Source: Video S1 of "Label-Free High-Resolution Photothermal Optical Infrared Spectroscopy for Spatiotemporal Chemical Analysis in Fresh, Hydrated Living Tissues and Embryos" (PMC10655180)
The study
The authors use optical photothermal infrared (O-PTIR) imaging, which combines a pulsed infrared laser with a 532 nm probe beam, on fresh hydrated tissues and living embryos, and test how tissue responds to the irradiation.

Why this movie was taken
It is one of two movies used to examine cilia in airways of precision-cut mouse lung slices (300 µm thick, filled with agarose, cultured live). Airways were exposed to O-PTIR at 22 or 48% infrared power and followed for 48 h. The listing describes embossed contrast movies taken 48 h after irradiation; which laser power, or whether this file is a control, is not stated. Mouse genotype is not given for the lungs. Transmitted light, no fluorescent marker, single panel. The methods give a 20× objective and 30 Hz recording; playback speed is unknown. Scale bar 20 µm. A white arrow, unexplained, is drawn on later frames.

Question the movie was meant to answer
What is the state of ciliary motion in the airway after O-PTIR imaging?

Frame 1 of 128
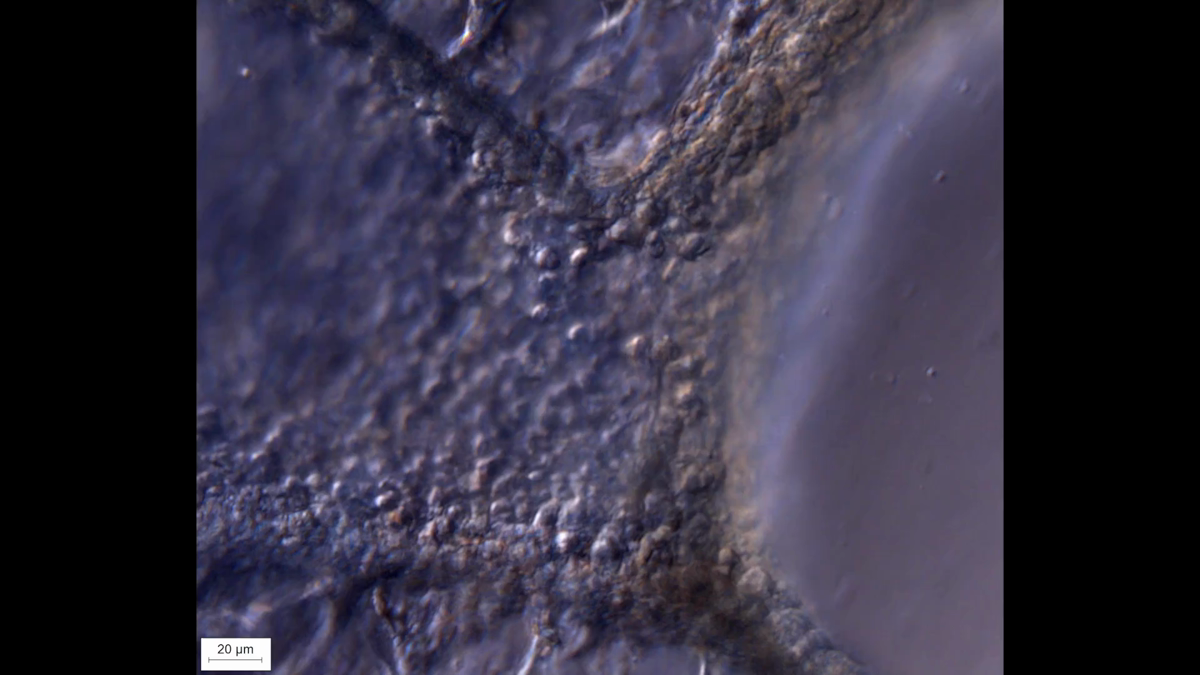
This is a living mouse airway wall in a lung slice, and the experiment asks whether its ciliated cells still work two days after O-PTIR imaging. Mouse airway epithelium is known to mix multiciliated cells with dome-topped secretory club cells. Each multiciliated cell carries many cilia about 5 µm long, whose dynein motors burn ATP to slide microtubule doublets and drive a beat, typically around 10 to 20 per second, that moves mucus along the airway. Beating therefore tests membrane integrity, energy supply and motor proteins together. Absorbed infrared could heat the tissue and harm any of these, and the 48 h wait allows delayed death to appear.

Here the epithelium appears as a carpet of small rounded bumps, probably cell apices seen partly face-on, between thicker walls cut more edge-on. Wavy fibres, probably collagen and elastin, lie in the angle where two walls meet, with thin strands of likely alveolar tissue beyond. The smooth space beside the wall is probably an agarose-filled lumen. The lining looks largely continuous, without obvious wholesale loss, though some bright, rounded cells near the wall junction could be bulging club cells or damaged, detaching ones. Individual cilia are not resolved, and one frame cannot show whether they beat.

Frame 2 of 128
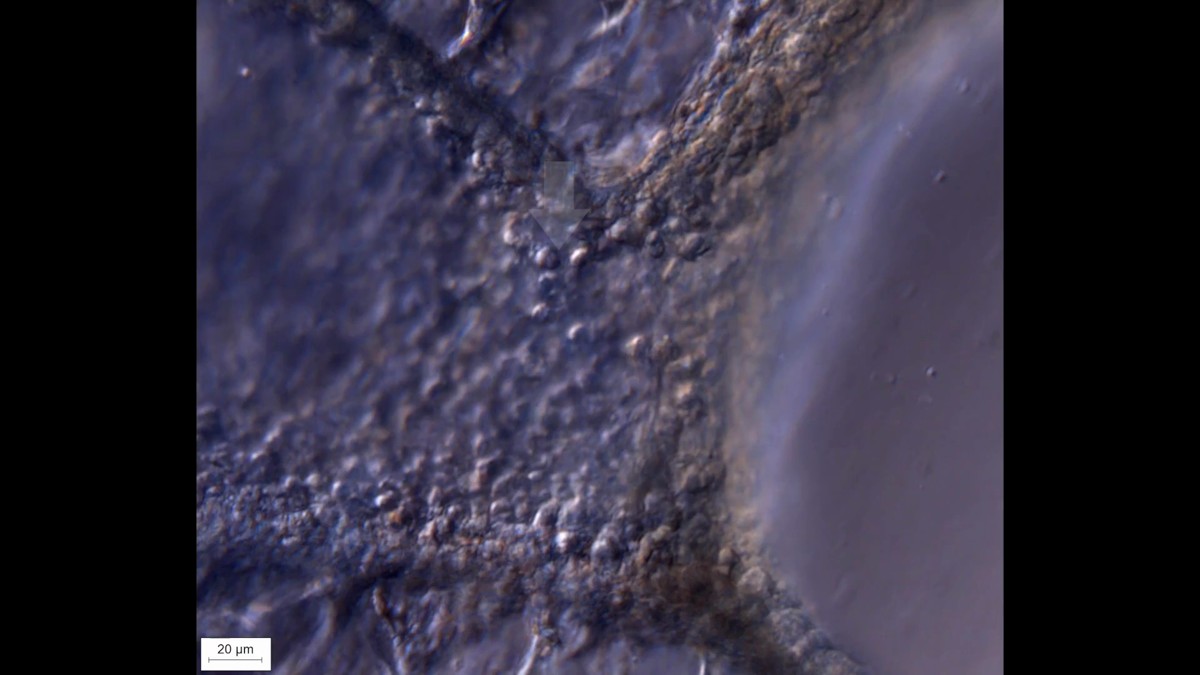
The airway epithelium changes locally over this single step while its framework stays fixed. In the gap between the small cells that trail away from the arrow's tip, a bright glint appears, and the rounded cells around it change shading. A spot just above the wall at the foot of the carpet changes too. The wavy fibres, the alveolar strands and most of the carpet show no comparable change, so this is not the whole slice moving.

Change confined to spots about the size of a cell, over cells that do not travel, is what beating cilia should produce. If these are consecutive frames at the stated 30 Hz, about 33 ms separates them. A cilium beating 10 to 20 times per second would complete roughly a third to two thirds of a cycle in that time and bend light differently. One step cannot show that the change repeats, so beating is so far a promising reading rather than an established one.

The authors' arrow now fades in toward these cells, probably marking where they want ciliary motion judged.

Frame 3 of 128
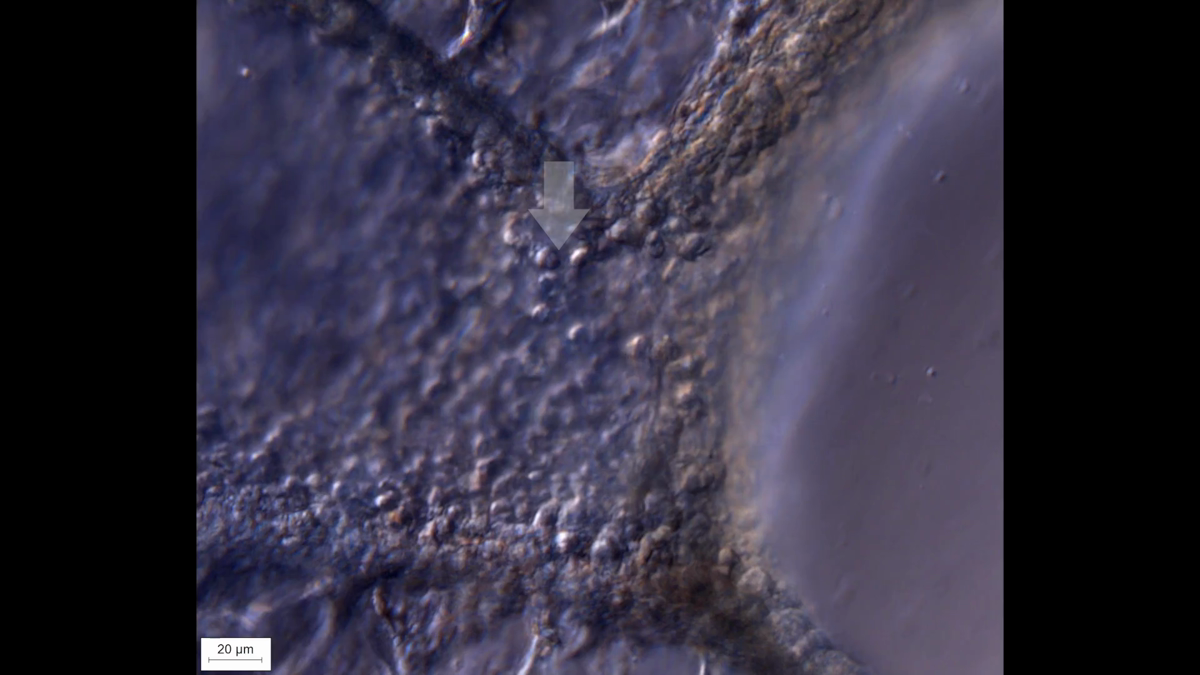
The cells below the arrow change again, and in the same places: the gap between the small trailing cells and the bright edges of the cells beside it shift in shading, as does the spot at the foot of the carpet. A new patch inside the carpet joins them. The right-hand cell of the pair at the arrow's tip stays almost unchanged, as do the fibres behind it, so the activity differs between near neighbours.

That patchiness fits a mosaic epithelium, in which multiciliated cells sit among non-ciliated club cells. Junctions, the cortical actin in which the basal bodies are anchored, and the basement membrane hold each cell nearly fixed while its cilia sweep above it, so beating should appear as local flicker without displacement of whole cells. Two steps at the same sites make random noise less likely. A loosely attached cell trembling on its own would look similar, so a rhythm is still needed. The arrow is growing more opaque, but the changing cells lie beyond its outline.

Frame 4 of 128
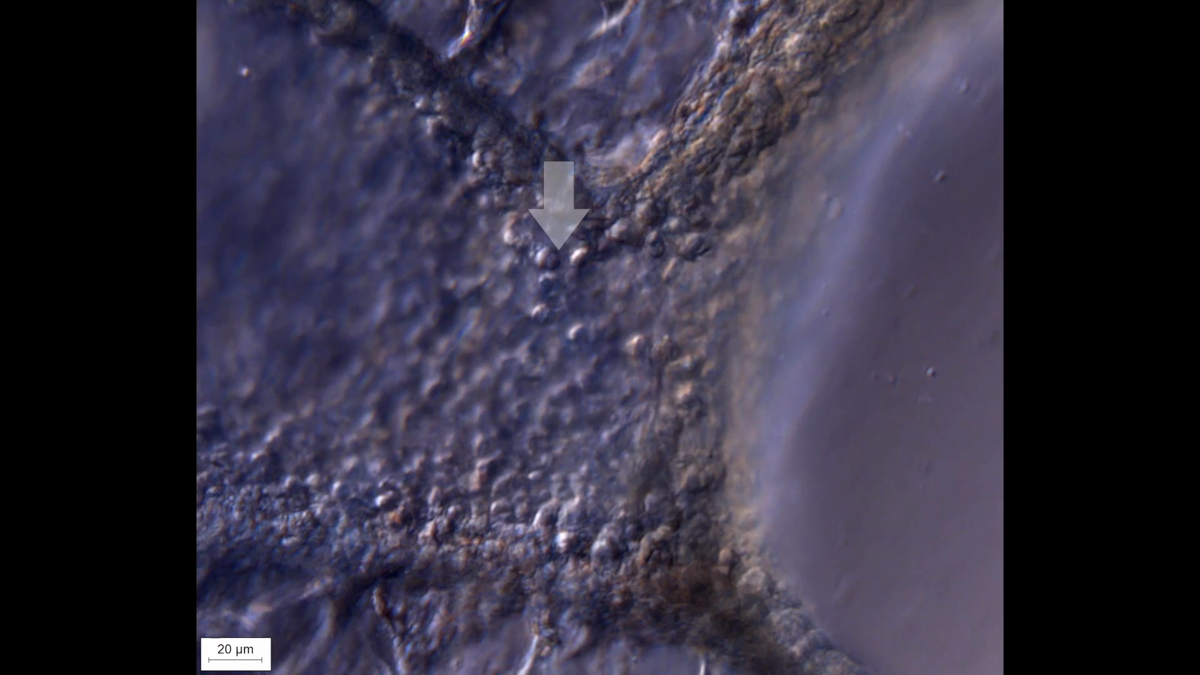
The active spots in the airway lining keep changing. The largest difference is now in a bright rounded cell beyond the end of the trailing row, near the top of a dark strand, while the gap between the trailing cells and the left-hand cell at the arrow's tip also change shading. Different cells peak in different steps, as expected if each ciliated cell beats at its own phase. A shift of the whole slice would move them together.

The smooth space beside the wall offers a second possible test, because beating cilia drive fluid and would carry loose particles along the surface. The small specks there stay in place. That does not contradict ciliary activity at the arrow: if the space is filled with agarose, as is likely, gel would hold particles still, and the specks may lie too far from the active cells. They therefore report on fluid transport there, which is not evident, and not on whether cilia beat.

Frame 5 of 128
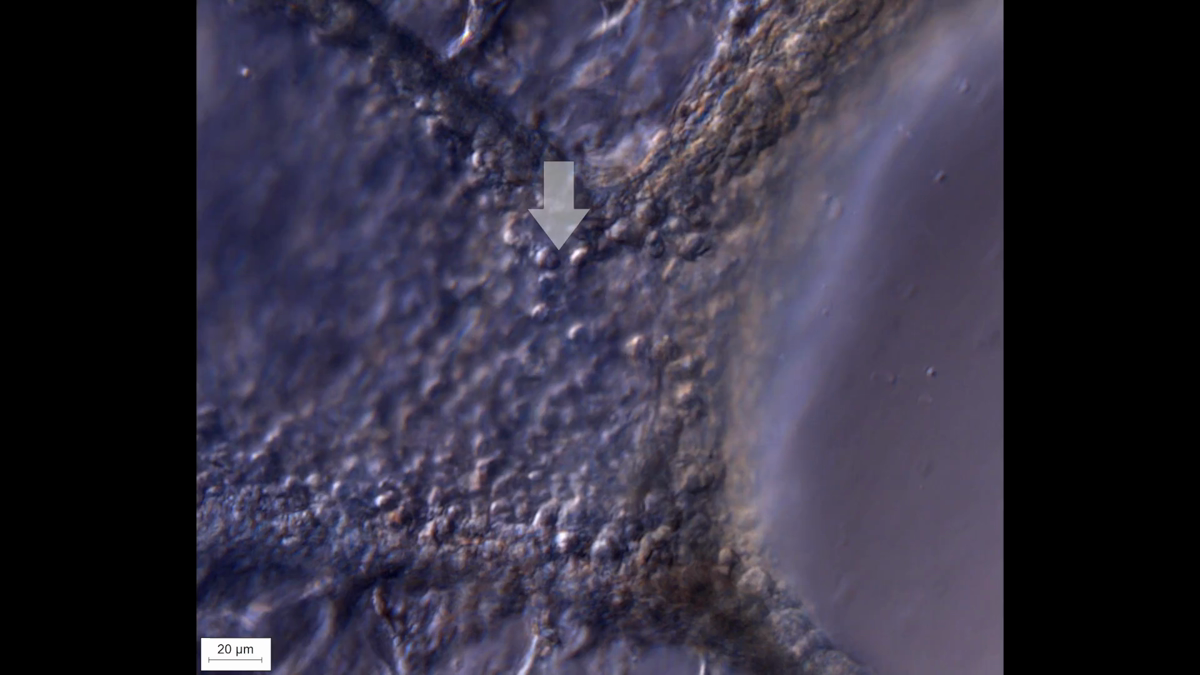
The airway epithelium shows local flicker for a fourth step running. The gap between the trailing cells, a cell farther along that row, the left-hand cell at the arrow's tip, the large rounded cell near the dark strand and the spot at the foot of the carpet all change shading, while their outlines stay in place. The fibres and alveolar strands remain still, so neither tissue drift nor contraction accounts for it.

Where apices face the viewer, cilia point roughly along the line of sight. Beating then appears as shimmer across the apical surface and not only as motion at a free edge. The flicker over the face-on cells fits that geometry. Its return to the same cells makes beating cilia a better explanation than camera noise or video compression, which should not keep choosing the same few cells and sparing equally sharp neighbours. Too few steps have passed to judge a beat rate.

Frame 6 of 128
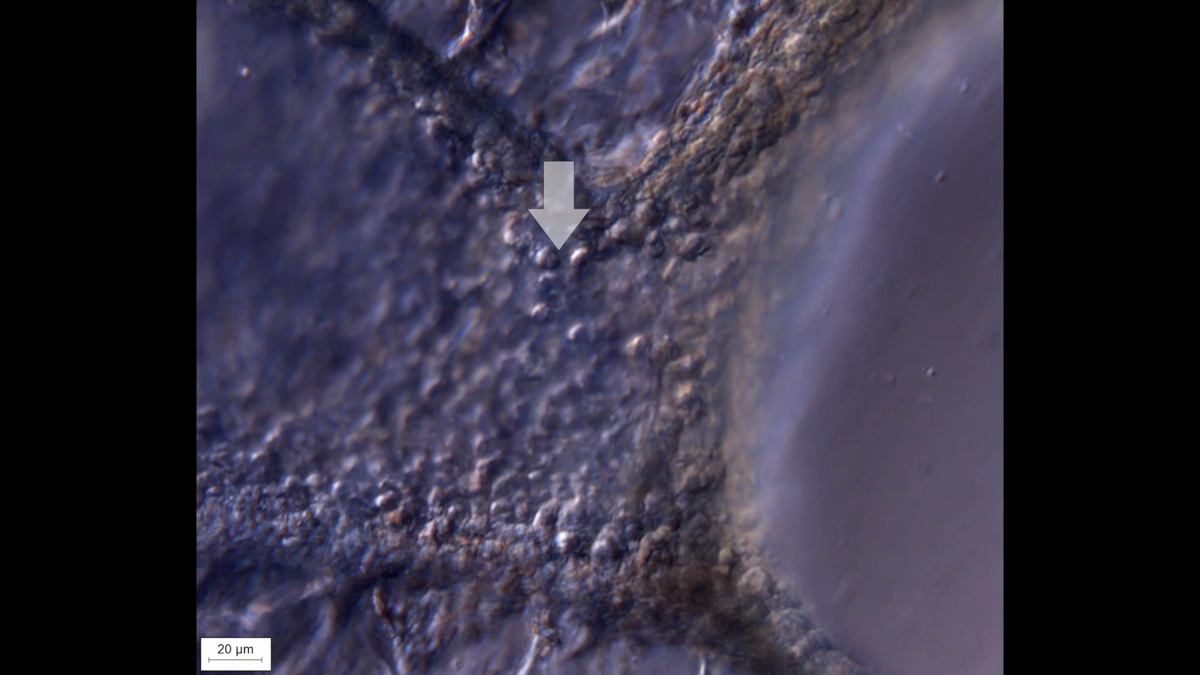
The flicker continues in the airway lining, but its pattern shifts from cell to cell. The large rounded cell near the dark strand and a cell far along the trailing row change most in this step, while the pair at the arrow's tip and the spot at the foot of the carpet pass through a quiet moment. Alternation of this kind is expected of oscillators running out of step.

The six frames so far, if consecutive at 30 Hz, span under 0.2 s, or about two to three beats at typical mouse rates. That is enough to see each site change repeatedly but too short to fix a rhythm. The cell bodies keep their contacts and none blebs or detaches, although such injury responses usually take minutes or longer, so their absence here says little. The arrow is still gaining opacity and is not a tissue response.

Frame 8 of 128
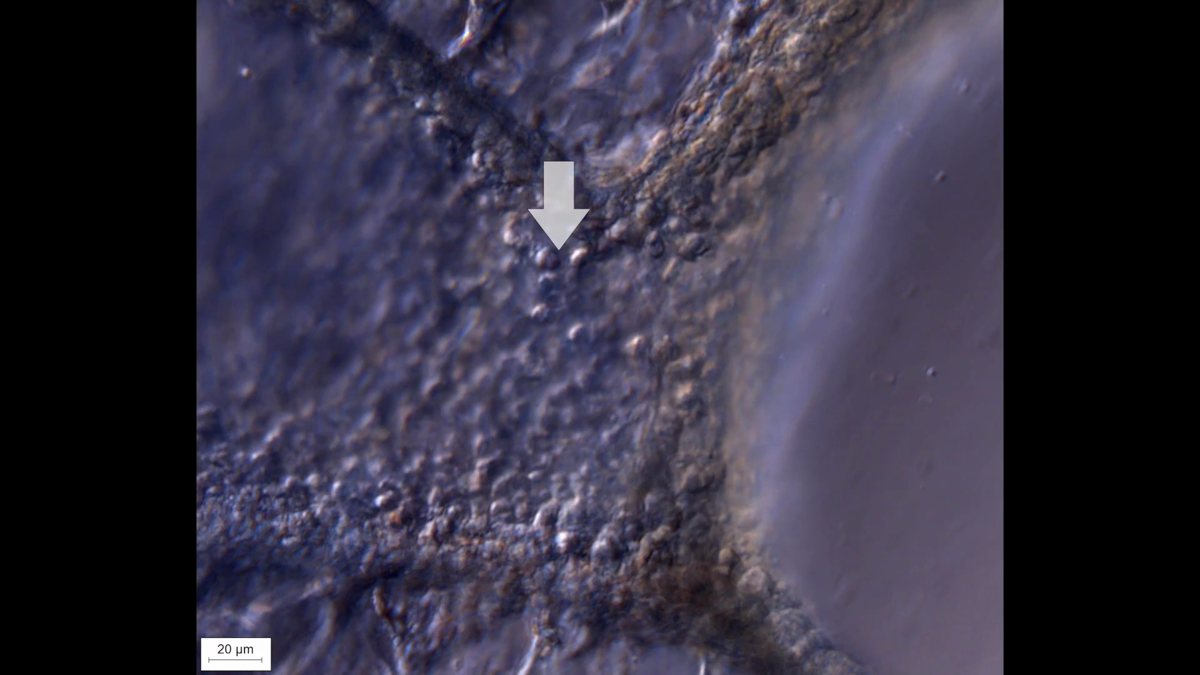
The same small set of epithelial sites keeps flickering: the gap and cells of the trailing row below the arrow and, most strongly now, the spot just above the foot of the carpet. The cells lining both walls keep their outlines and contacts, with no blebbing or detachment.

The spatial pattern is informative. Because multiciliated cells in mouse airway are interspersed with non-ciliated club cells, beating should make some cell-sized patches shimmer repeatedly while their neighbours stay still. That is what happens here: the active spots are a few to about ten micrometres across, separated by quiet carpet. Some quiet areas, especially those far from the arrow, are blurred, so cilia there could be missed; the active spots should not be taken as a count of ciliated cells. Working cilia are now the leading explanation for the flicker.

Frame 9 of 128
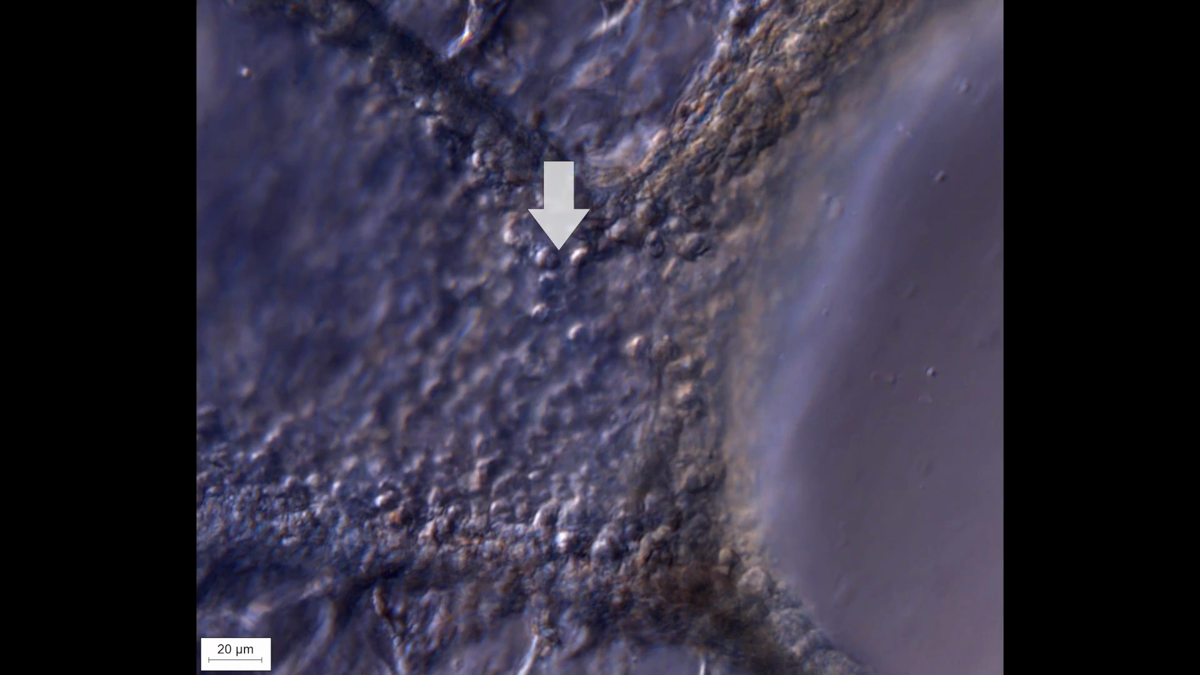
Cells of the trailing row below the arrow, the large rounded cell near the dark strand and the spot at the foot of the carpet all change shading again. Their positions and contacts hold, so the epithelium is attached and locally active at once.

These two properties mean different things. Junctions and matrix adhesions can hold a cell in place for some time after its ATP supply falls, whereas dynein-driven beating depends on continuous ATP. An intact lining could not by itself stand in for working cilia. Repeated flicker on particular cells goes further: if it is ciliary, those cells still make ATP and retain functional axonemes. The alternative is passive trembling of loosely attached cells, which should lack a steady rhythm, and these few frames do not yet separate the two at every site.

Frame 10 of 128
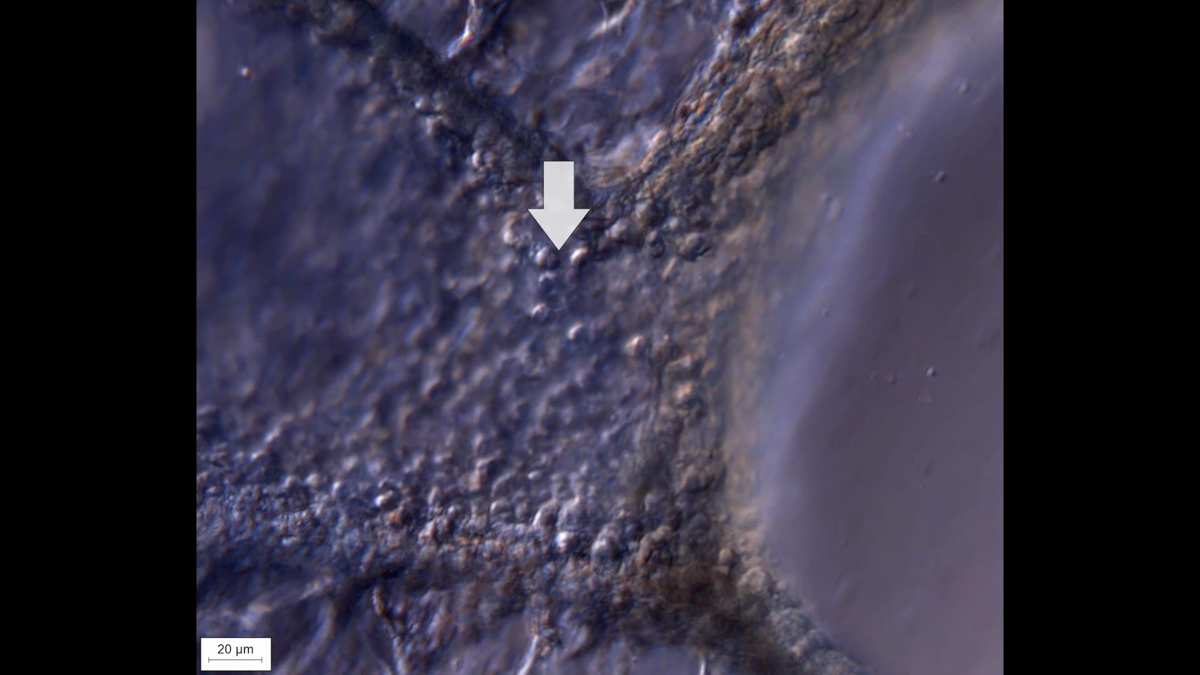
The airway epithelium keeps flickering at fixed sites, now strongest in the gap between the trailing cells, in a patch within the carpet and at two spots along the foot of the carpet. One bright cell of the trailing row, active in the step before, is nearly still. Such a pause would fit a cilium sampled near the same point of its stroke, or a brief lull.

The active sites help place the airway. They lie on the carpet and along its side walls, and not in the alveolar strands beyond them. The carpet is therefore probably airway lining seen face-on, with its cilia projecting into a lumen above or below the focal plane. The smooth space beside the wall could then be a connecting airway or even a vessel. Its border blurs into a broad, out-of-focus band that would hide a fringe about 5 µm tall, so the stillness there says little about cilia.

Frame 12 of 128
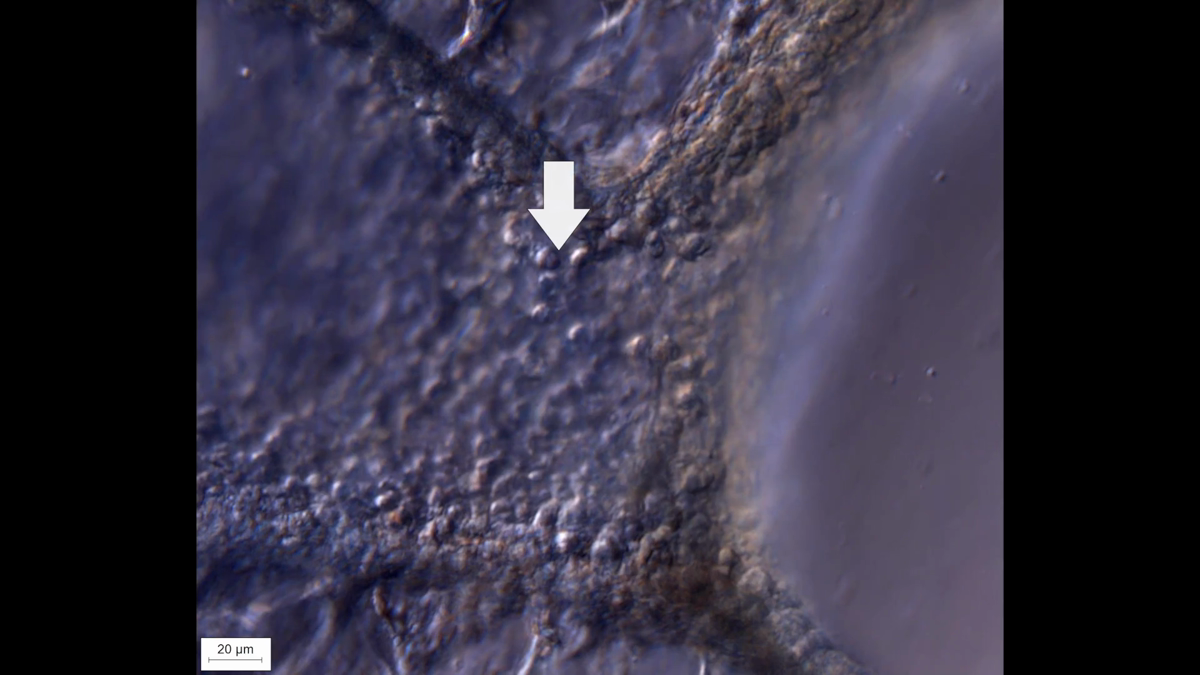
The flickering sites persist in the trailing row below the arrow, at the left-hand cell of the arrow-tip pair and at the foot of the carpet, while the cell bodies keep their places. If the frames are consecutive at 30 Hz, about 0.4 s has now passed, enough for roughly four to seven beats at typical mouse rates. Recurring shimmer on particular cells is now evident, which favours beating cilia in this focal plane.

The beat rate is harder to judge. Ciliary dynein works more slowly in the cold: mouse tracheal cilia have been measured at about 18 beats per second at 37 °C and 13 at room temperature (PMC4199259), and the imaging temperature here is not stated. At 30 frames per second, beats faster than 15 per second would masquerade as slower ones. The movie can therefore show that these cells move without giving a secure rate.

